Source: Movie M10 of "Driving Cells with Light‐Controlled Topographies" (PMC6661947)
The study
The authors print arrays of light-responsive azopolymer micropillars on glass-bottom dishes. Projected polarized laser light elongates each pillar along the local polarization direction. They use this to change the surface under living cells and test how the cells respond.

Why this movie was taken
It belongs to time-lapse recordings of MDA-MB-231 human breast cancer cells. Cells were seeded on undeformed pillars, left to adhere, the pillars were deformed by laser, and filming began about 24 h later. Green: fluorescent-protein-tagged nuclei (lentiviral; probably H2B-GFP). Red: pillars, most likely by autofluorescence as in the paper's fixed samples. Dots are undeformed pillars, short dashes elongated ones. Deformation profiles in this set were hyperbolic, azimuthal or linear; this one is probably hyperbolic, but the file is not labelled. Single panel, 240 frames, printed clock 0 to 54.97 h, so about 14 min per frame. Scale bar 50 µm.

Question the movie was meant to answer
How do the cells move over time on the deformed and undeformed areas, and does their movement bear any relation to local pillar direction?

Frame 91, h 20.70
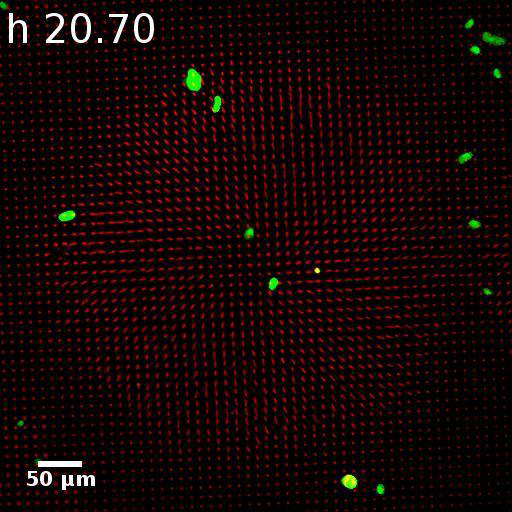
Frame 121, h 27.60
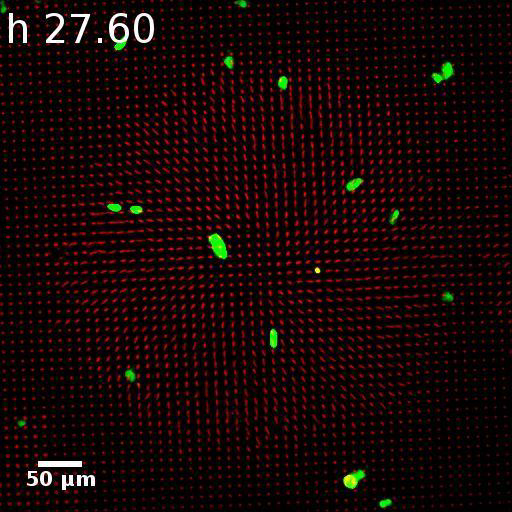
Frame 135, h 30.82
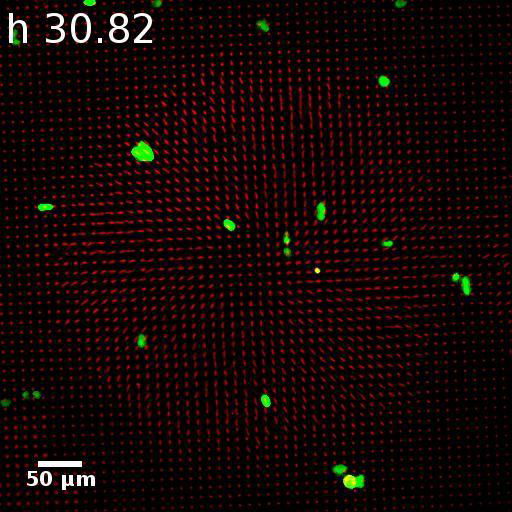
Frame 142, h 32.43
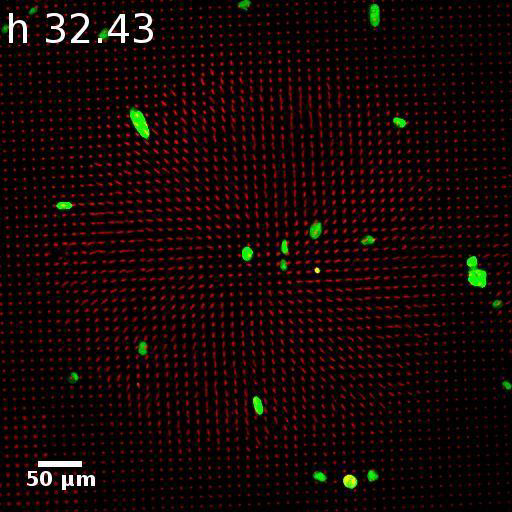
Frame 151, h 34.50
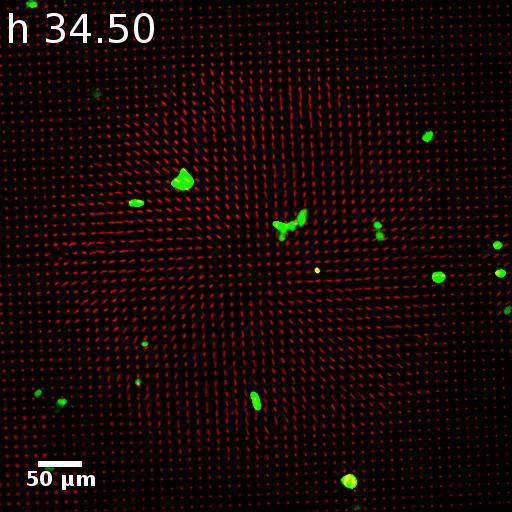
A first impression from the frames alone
Guidance may be four-fold: strict where pillar direction matches lattice rows, loose on the diagonals. Frames: the tightest tracks lie on the four arms. They are the left-rim daughter, the top cell (sideways spread under about 20 µm over more than 150 µm of travel), the bottom lineage (within about 25 to 30 µm sideways from h 23 to the end) and the large right-rim cell. Much of the crossing recorded in the notes lies in or near diagonal sectors: the upper-left newcomer at h 13.8, the lobed cell, and upper-right cells. The pillars stand on a roughly square grid. On the arms, elongated pillars line up end to end as near-continuous rails; on the diagonals neighbours are farther apart along the axis and the pillars look shorter. Inference: orientation and lattice geometry act together, so pooling all angles hides a strong and a weak regime. It also offers another reason why the largest nucleus follows pillars least: it lives mostly on the upper-left diagonal.

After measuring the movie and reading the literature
Cells follow stretched pillars best along grid rows
In three movies, breast cancer cells followed light-stretched micropillars more closely where the stretch ran along the rows of the pillar grid than where it ran diagonally; about half of the difference goes with weaker stretch on the diagonals, and a small separate pull from the grid is possible but unproven.

The test that would settle the cause, the same light pattern on a rotated grid with equal stretch, does not exist in these movies. Matching pillar stretch, the best substitute, left a small arm advantage that is not significant in any of three movies once the largest nuclei are removed.

Cells here crawl on a square grid of pillars that polarised light has stretched in a roughly radial pattern; the supplement lists M10 as radial. On the left, right, top and bottom arms the stretch runs along grid rows; on the diagonals it runs between them. The first reader thought cells kept strictly to the pillars on the arms and loosely on the diagonals.

The difference is there. I compared each roughly one-hour step with the local pillar axis (1 parallel, 0 random): arms 0.52 (43 tracks), intermediate 0.27, diagonals 0.15 (27 tracks), unstretched surroundings -0.01. The nuclear long axis gives 0.59 against 0.23. The order holds in 3 of 3 movies with both sectors and in 10 of 11 usable sector pairs. But the right arm is loose (0.21), and the decline is gradual, not two regimes.

The proposed cause is only partly supported. Diagonal pillars measure as less stretched in all three movies, and alignment rises with stretch. Including stretch halves the lattice coefficient for steps, 0.124 to 0.064 [0.013,0.114], and leaves 0.054 [-0.003,0.111] for nuclear axes. Taken singly, 1 of 3 movies keeps a significant step coefficient and none a nuclear one. The linear movie shows that strongly stretched pillars 35° off the rows still guide cells.

For a real grid effect, mean paths turn about 7° [3,10] toward the nearest row, the same way in 4 of 4 movies, though significant in only 2. Pillar-angle error would work against this. Against it, the pull is uneven between clockwise and anticlockwise offsets and reverses on one side in M8; the linear movie offers one offset only; very long pillars read too long on rows; and grid and pixel axes almost coincide.

Big nuclei follow poorly on the diagonal (0.07) but score 0.47 on arms; others on the diagonal score 0.24, with overlapping intervals. Place may explain part of the lobed cell's behaviour.

The paper pools all angles (Fig 2d-f) and does not treat grid direction as a variable, though it notes that neighbouring pillars nearly merge. Broken ridges and pillar lattices are known to steer cells. What is added is a measured confound: pooled guidance scores mix pillar direction, stretch and grid angle. Adhesions and cell bodies were not imaged, so the 'rail' mechanism is untested. Separately, the movies measure 9 and 11 µm pitch, while Methods state 5 and 7 µm.

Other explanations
1. Elongation alone (about 45%): the remaining lattice coefficient, about 0.06, may be error in measured elongation. Synthetic pillars read equal at all angles up to 6 px length at 9.7 px pitch, but 0.65 on-row vs 0.58 at 45° for 8 px; at 7.87 px pitch, 6 px pillars read 0.50 vs 0.42. This same bias could exaggerate the arm-diagonal elongation gap, so matching is imperfect in both directions of argument.
2. The large lobed cell makes the diagonal look weak (about 10% as main cause): big nuclei on the diagonal 0.07 [-0.16,0.31] (49 steps, 18 track pieces), others there 0.24 [0.04,0.45] (52, 19), big nuclei on arms 0.47 [0.24,0.77] (33, 11). These are size classes, not followed identities. Within the upper-left sector the smaller nuclei give 0.27 [-0.00,0.56] on 20 steps; the overlap with 0.07 leaves the size effect open.
3. Pillar-angle error (10%): synthetic angles are right within 0.5° at moderate stretch and drawn up to 3.9° toward rows at high stretch; that would hide a row-ward rotation, not create it.
4. Tracking swaps or pixel-grid bias (5-10%): nuclear axes show the same sector order. Lattice and pixel axes differ by only 2.4°, so the faint row preference outside the patch, cos4 0.044 [0.014,0.078], may be an artefact; the outside nuclear values disagree (-0.13 in M8, +0.10 in M9, about 0 in M10 and M7).
5. Few cells or hot spots (15%): sector means, 11 arm vs 12 diagonal sectors, 0.41 vs 0.23, Mann-Whitney p=0.025; four sectors of one movie are not independent dishes.
6. Handed bias in M9: all offsets have one sign, so its rotation cannot separate lattice pull from chirality.
Rivals can act together, so the figures do not sum to 100%.

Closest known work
Nearest opened: PMC7672072 (opened by keyword): osteoblasts on gratings, broken ridges, ridges plus pillars, oblongs; broken ridges align cells best among the discontinuous patterns (21°). Same: end-to-end continuity matters. Differs: as described there, the discontinuous features are broken-up gratings, not features turned against their own lattice.
PMC7642591 (review, opened by keyword): pillar lattices as multidirectional cues; cites Kim 2009b (fibroblasts migrate along the long axis of a ridge grid), Hamilton and Brunette 2005 (gaps at grid corners guide cells diagonally) and Simitzi 2015. None of those three was opened.
PMC5180168 (opened by keyword): DRG neurites follow lattice axes (30, 90, 150°) at 0.6-3.2 µm spacing but not at 4-15 µm. Differs: neurons on unstretched pillars; it speaks against a strong lattice effect at our 9-11 µm pitch.
PMC4560728 (opened by keyword): Schwann cells and axons follow the long axis of elliptical microcones. Differs: no test of lattice.
PMC5394287 (abstract only): sparser aligned cues weaken contact guidance.
PMC6661947 (source, opened): same movies, angles pooled.
Left as new: guidance split by the angle between pillar axis and lattice row in these movies. I found no such test in 8 title-and-abstract searches, which is weak evidence of absence.

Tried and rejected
The first tracker (9 px limit) fragmented fast cells here and in M9; replaced by merged detections and a 20 px limit. M7 and M8 keep the 9 px tracker, so absolute scores should not be compared between movies. A near-static bright rod in M9 escaped the static filter and was removed by position; the a check-21 M9 scores still contain it. Two sharply separate regimes: not supported, alignment falls gradually with lattice angle in 3 of 3 movies. Diagonal steps preferring rows outright: not seen (cos4 near 0). Lobed cell as sole cause: rejected. Step length was a covariate in one regression and dropped in the final one because it may itself depend on guidance. Not run: unmatched sector scores restricted to frames 91-240, matching by radius, and elongation recalibrated against the synthetic bias. Not possible here: a rotated lattice.

